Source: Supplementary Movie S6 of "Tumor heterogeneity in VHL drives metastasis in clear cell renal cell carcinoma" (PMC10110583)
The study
The authors delete the VHL tumor suppressor gene in renal cancer cell lines and study how cells with and without VHL affect each other, including the role of the secreted protein periostin (POSTN).

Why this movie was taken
It is a 2D scratch assay on mouse RENCA (RC) cells. VHL-WT cells (mStrawberry, red) and VHL-knockout cells (EGFP, green) are co-cultured, and a pipette tip scrapes a gap across the layer. Top row (a): control reagent (PBS). Bottom row (b): anti-periostin monoclonal antibody MPC5B4 (1 µg/mL; spelled MPC4B5 in the movie caption). Left panels: both colours. Right panels: TRITC channel only, showing VHL-WT cells. White dotted lines lie along the gap edges in the first frame and are in the same place in the last; the paper does not explain them. Methods: 10x objective, images every 15 min for 20 h; no clock or scale bar is seen in the frames supplied, and the file's frame count does not obviously match this interval.

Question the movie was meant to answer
Does the anti-periostin antibody affect the movement of VHL-WT cells co-cultured with VHL-knockout cells, and if so how?

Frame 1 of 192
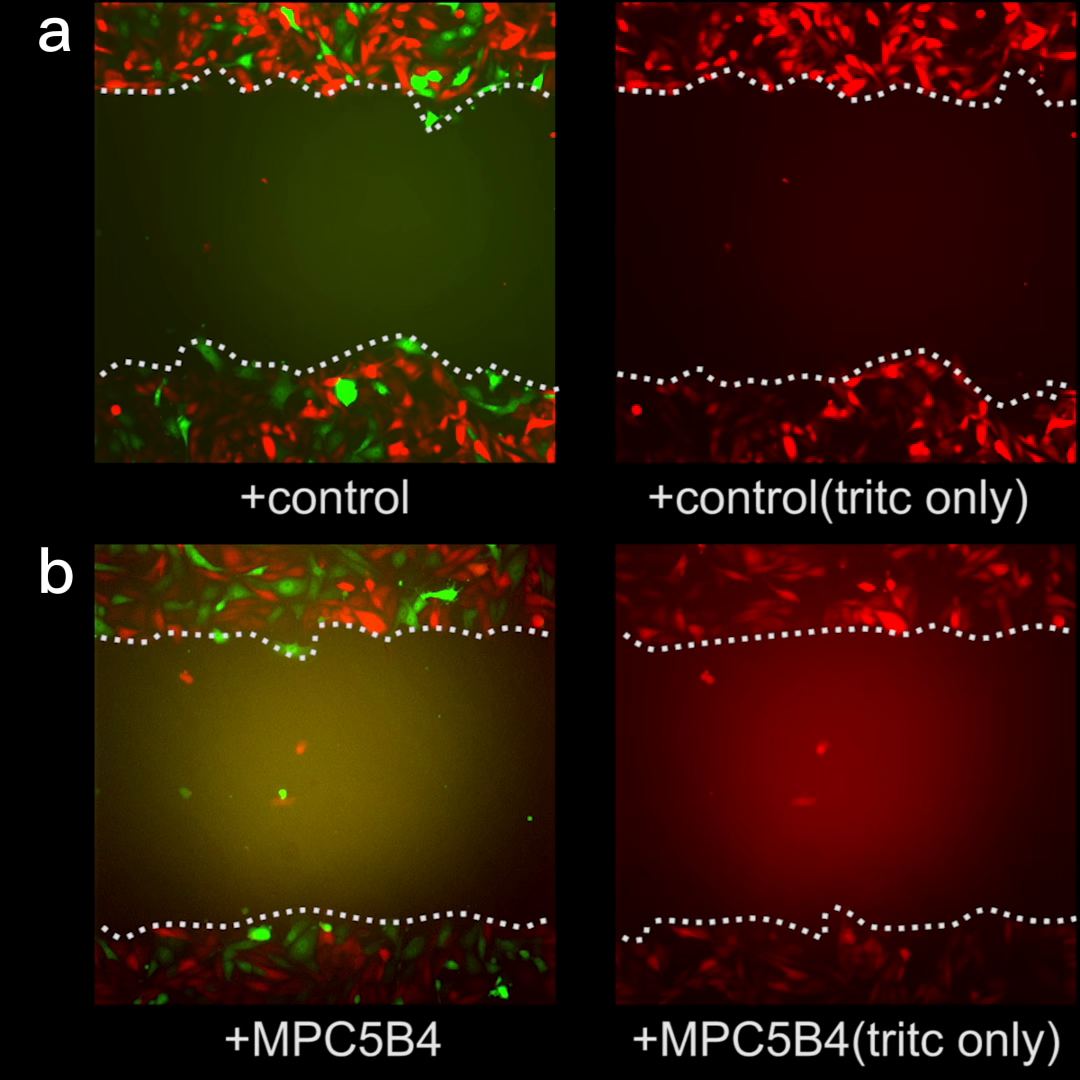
Two RENCA tumour populations share this layer: VHL-WT cells carrying mStrawberry and VHL-knockout cells carrying EGFP. VHL normally marks HIF-α for degradation, so knockout cells should accumulate HIF-α and run a hypoxia-like programme even in oxygen. Periostin, a secreted matrix protein, is known from other work to bind αv integrins and activate FAK and Akt signalling, which favours adhesion turnover and motility. The experiment asks whether periostin, probably supplied largely by knockout cells, drives their VHL-WT neighbours to move. If so, MPC5B4 should slow WT entry into the gap.

Scratching removes neighbours on one side, and freed edge cells typically extend Rac-driven lamellipodia and crawl into the space. Here that response has barely begun, if at all: both gaps are open and of similar width, holding only a few specks or stray cells. Both genotypes are intermingled behind the margins, many of them elongated. In the control, knockout cells occupy several of the foremost points, so the WT front lies slightly behind the overall front in places.

WT cells look dimmer under antibody against a stronger background haze, so front position, rather than brightness, is the safer comparison. No antibody effect can be judged yet.

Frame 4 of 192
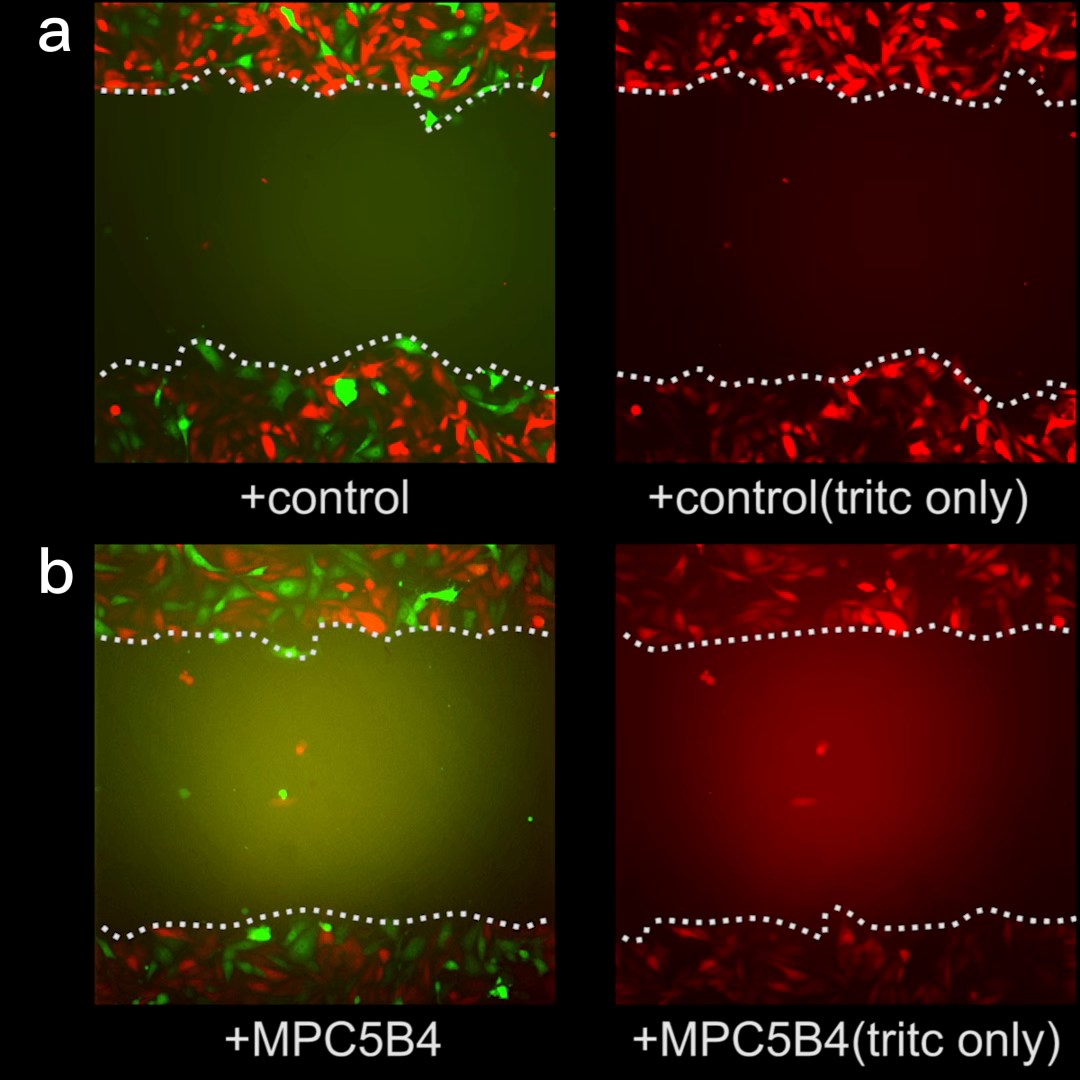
Neither population has moved into the gap yet. WT and knockout cells still sit on the starting margins in both conditions, and the knockout cells at the control's foremost points have not advanced. This fits the lag expected after scratching, when edge cells must reseal damage, polarise and build new adhesions before they crawl; those steps are not resolved here, and the interval may simply be too short for measurable travel.

The stray cells or fragments in the antibody-treated gap also hold their places. They may be loosely attached remnants of the scratch, and they should not be counted as migrants from either edge.

The EGFP-channel haze rises across the antibody-treated gap, including where there are no cells, so it reflects background rather than knockout cells making more EGFP. With both WT fronts still at their start, the interval says nothing yet about whether periostin drives them.

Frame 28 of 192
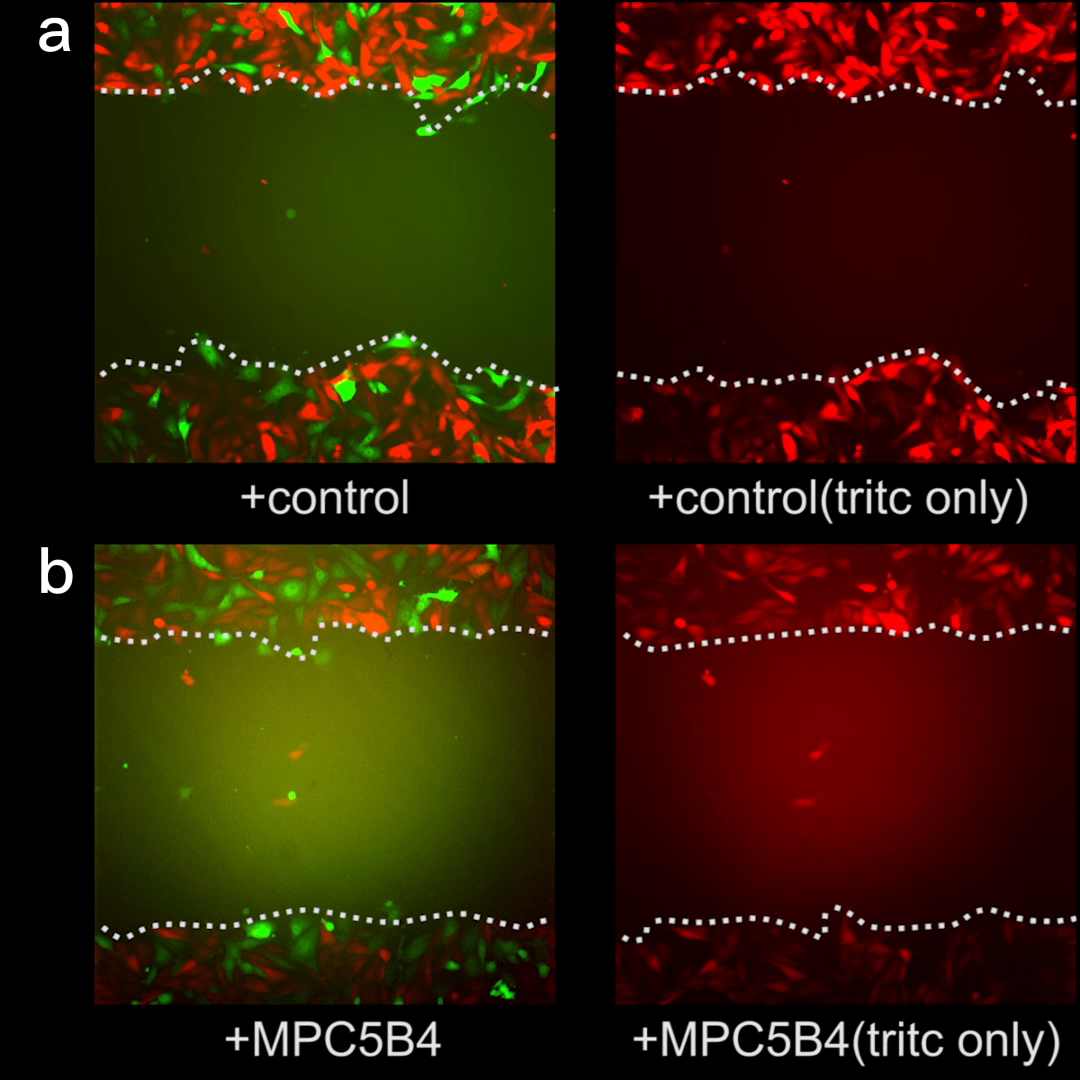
The edges are starting to stir, and the first small advances come from knockout cells. In the control, the foremost knockout cell now reaches slightly past its starting line. Under MPC5B4, faint knockout cells or protrusions show just beyond both margins. This fits edge cells extending protrusions into free space before the sheet follows, and it suggests the antibody does not block that first step in knockout cells. WT cells still lie essentially at their starting lines in both conditions, so no effect on them can be read yet.

One isolated WT cell in the antibody-treated gap gradually changes from compact to elongated while barely travelling. It is therefore probably attached and spreading, which corrects the earlier suggestion that these strays are all loose remnants. So MPC5B4 does not prevent this cell from changing shape, though directed migration is a separate matter.

Behind the upper antibody-treated margin, a WT cell becomes compact and bright, perhaps rounding for division, though detachment or death could look similar.

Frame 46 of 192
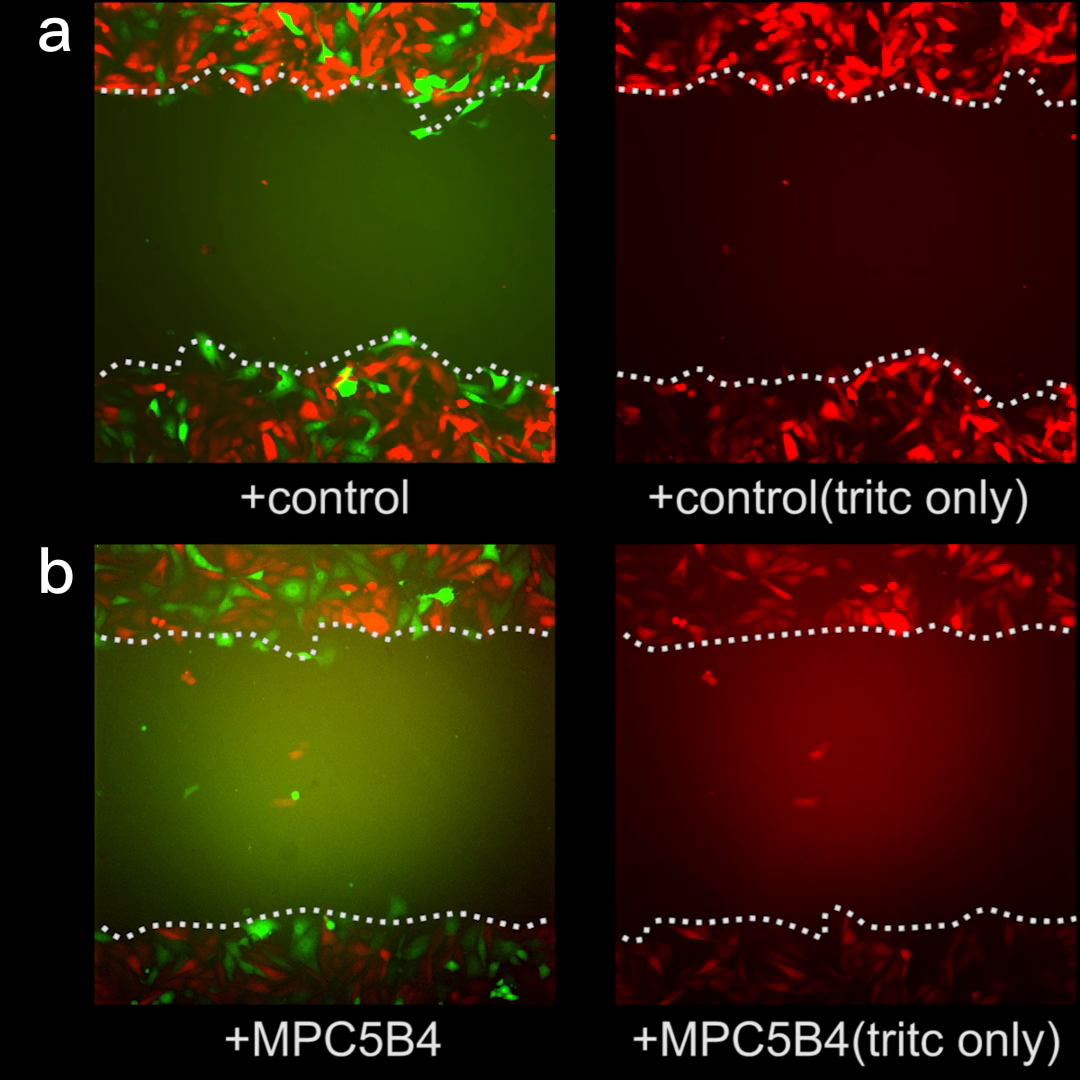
Edge cells are still mostly changing shape rather than travelling, and the clearest activity is in knockout cells. In the control, the foremost knockout cell goes from compact to stretched along the margin while gaining little ground, as expected if it is spreading and building new adhesions before sustained crawling. Under MPC5B4, faint knockout protrusions persist just beyond both margins, and an isolated knockout cell in the gap becomes more elongated, so the antibody does not prevent knockout cells from spreading. WT fronts remain close to their starting lines, although one WT cell in the middle of the control's upper margin now slips slightly past its line. That is too little to answer the periostin question.

The compact WT cell behind the upper antibody-treated margin stays smoothly round and then splits into two equal small bodies side by side. Clean rounding followed by an even split favours mitosis over fragmentation, so these are probable daughters. If so, MPC5B4 does not stop this cell from cycling, and proliferation could later add to gap filling alongside migration.

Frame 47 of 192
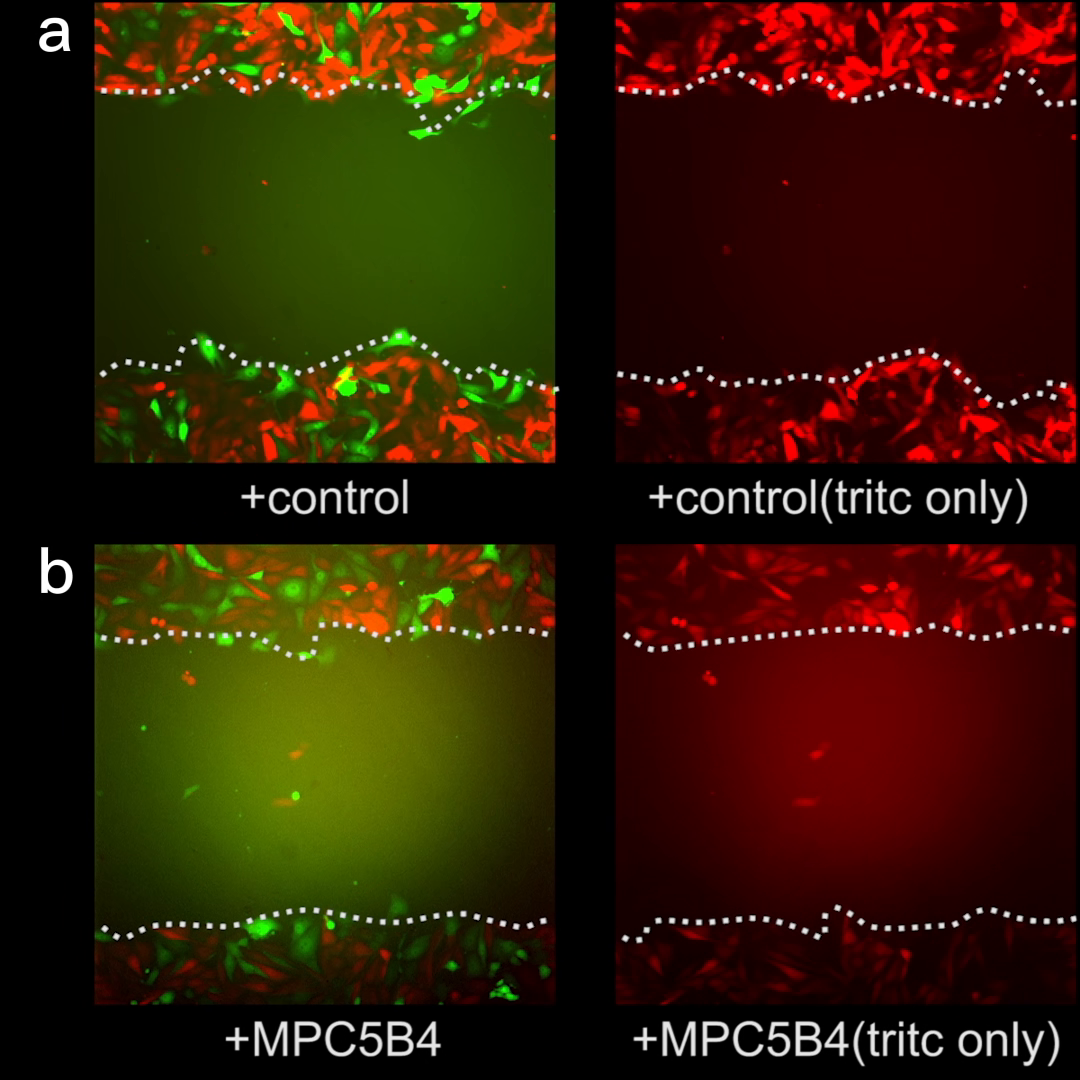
Neither population moves measurably over this single step. Knockout and WT cells hold the same positions along both margins, and the foremost control knockout cell stays stretched along the edge without gaining ground. Crawling by edge cells depends on repeated cycles of protrusion, adhesion and rear release, so one short step can easily show no net travel. This stillness is therefore not evidence of arrest in either condition, nor of an antibody effect.

Under MPC5B4, the two small WT bodies behind the upper margin remain side by side. They have neither respread nor broken up further, so probable daughters is still the better reading but is not confirmed. The isolated cells in that gap also keep their shapes and places, consistent with attachment without directed migration.

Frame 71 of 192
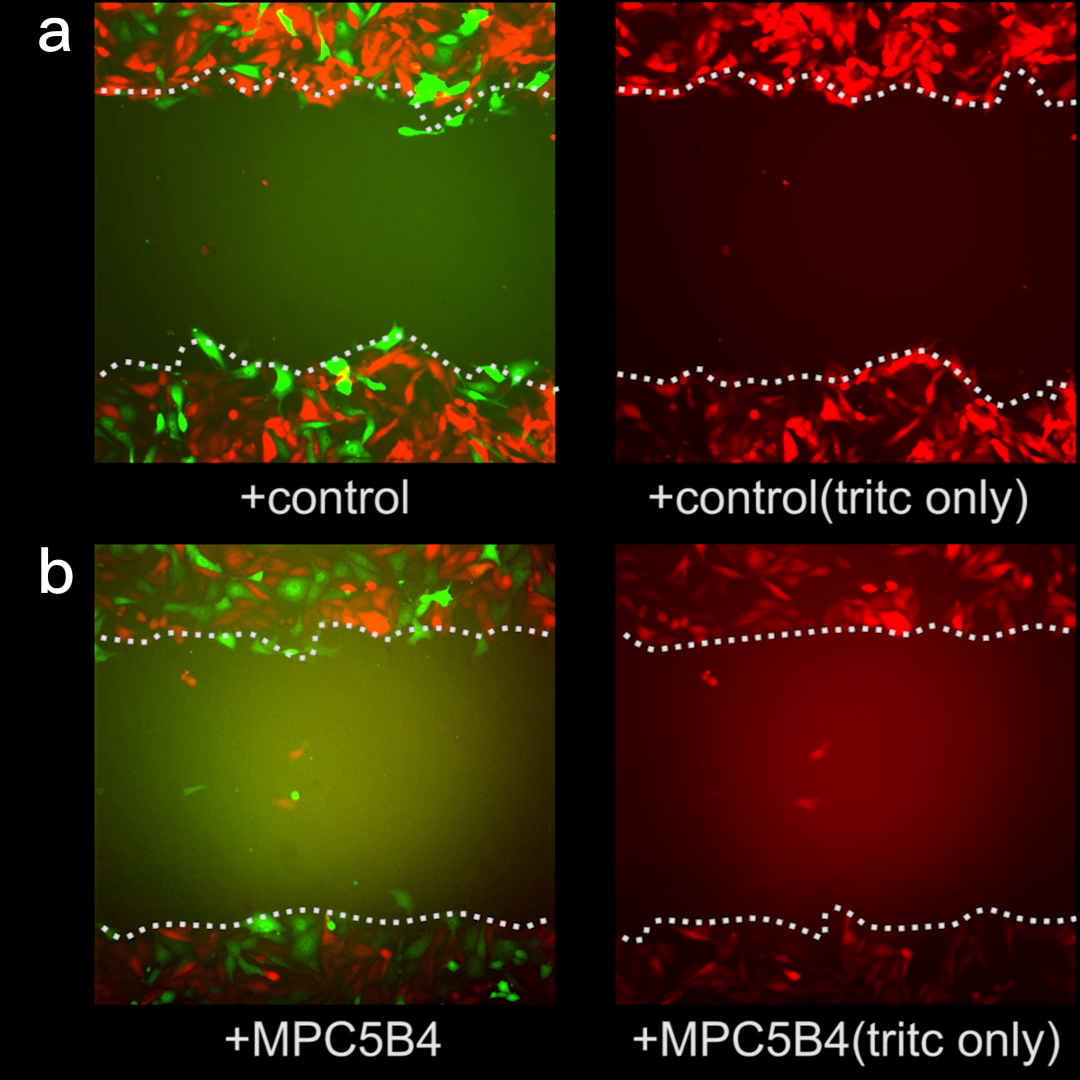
Knockout cells in the control are now shifting within the layer as well as at its edge. Behind the lower margin, a bright knockout cell pushes most of its body past an overlapping WT cell toward the gap, ending close to the starting line, while its rear stays behind and the two halves remain joined by a narrow waist. That hourglass shape fits squeezing over or under a neighbour, which this 2D view cannot separate. A WT cell beside it draws out a tail that breaks into beads, either retraction remnants or early death. The foremost knockout cell on the upper margin lengthens sideways along the edge with little gain into the gap, so its polarity is apparently not yet aligned with open space.

Control WT cells make their first small gain: a cell in the middle of the upper margin spreads past its line and others nearby show tips beyond it. WT fronts under MPC5B4 stay at theirs. This is the first hint of a difference, only a fraction of a cell deep. Knockout cells under antibody still extend beyond both margins.

The WT pair behind the upper antibody-treated margin dims but persists as two bodies, and a second WT cell nearby rounds and splits in two. WT cells therefore probably keep dividing under antibody although their front is not advancing.

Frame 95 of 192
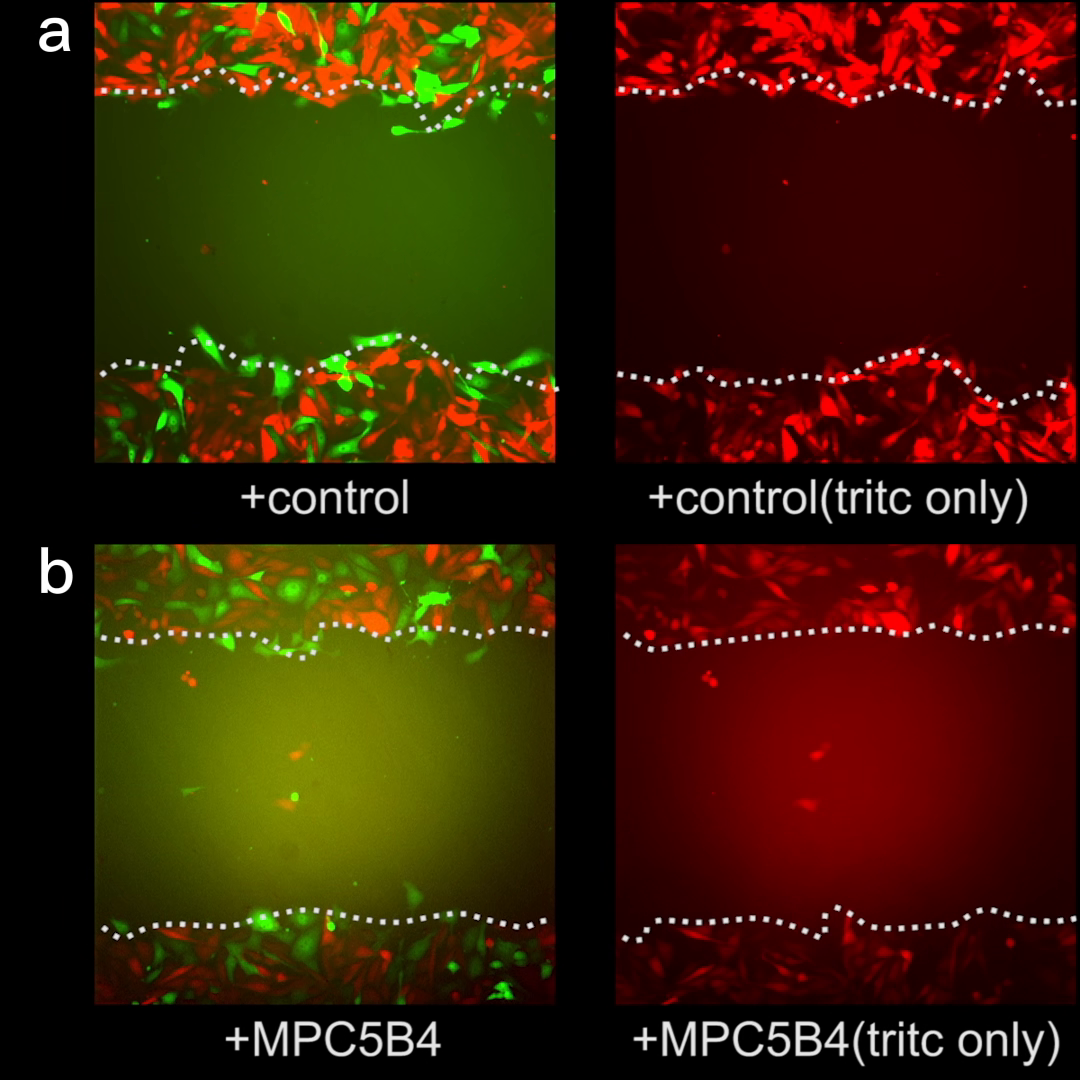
Both populations are now crossing the control margins by net movement, though only by a fraction of a cell length to about one. Knockout cells on the lower edge creep past the starting line, and an elongated pair behind it shifts toward the gap. Control WT cells follow: on the upper margin a central cell spreads broadly beyond its line and another sends a thin process into the gap, and on the lower margin WT cells begin to pass beside the knockout cluster. The foremost upper knockout cell still extends along the edge, so open space alone does not align every cell's polarity.

Under MPC5B4, a faint knockout cell beyond the lower margin gradually moves farther out, and others emerge from the upper margin. The antibody therefore does not abolish knockout entry. These cells may use periostin-independent motility, or blockade may be incomplete. WT fronts there have not moved, so a lag in the direction expected if periostin supports WT movement is becoming visible.

WT cells under antibody are nevertheless active: one behind each margin rounds and splits into two, and two more are now compact and bright, as before division. Poor WT advance is therefore not simply an arrest of the cells. Isolated cells in that gap remain attached without directed travel.

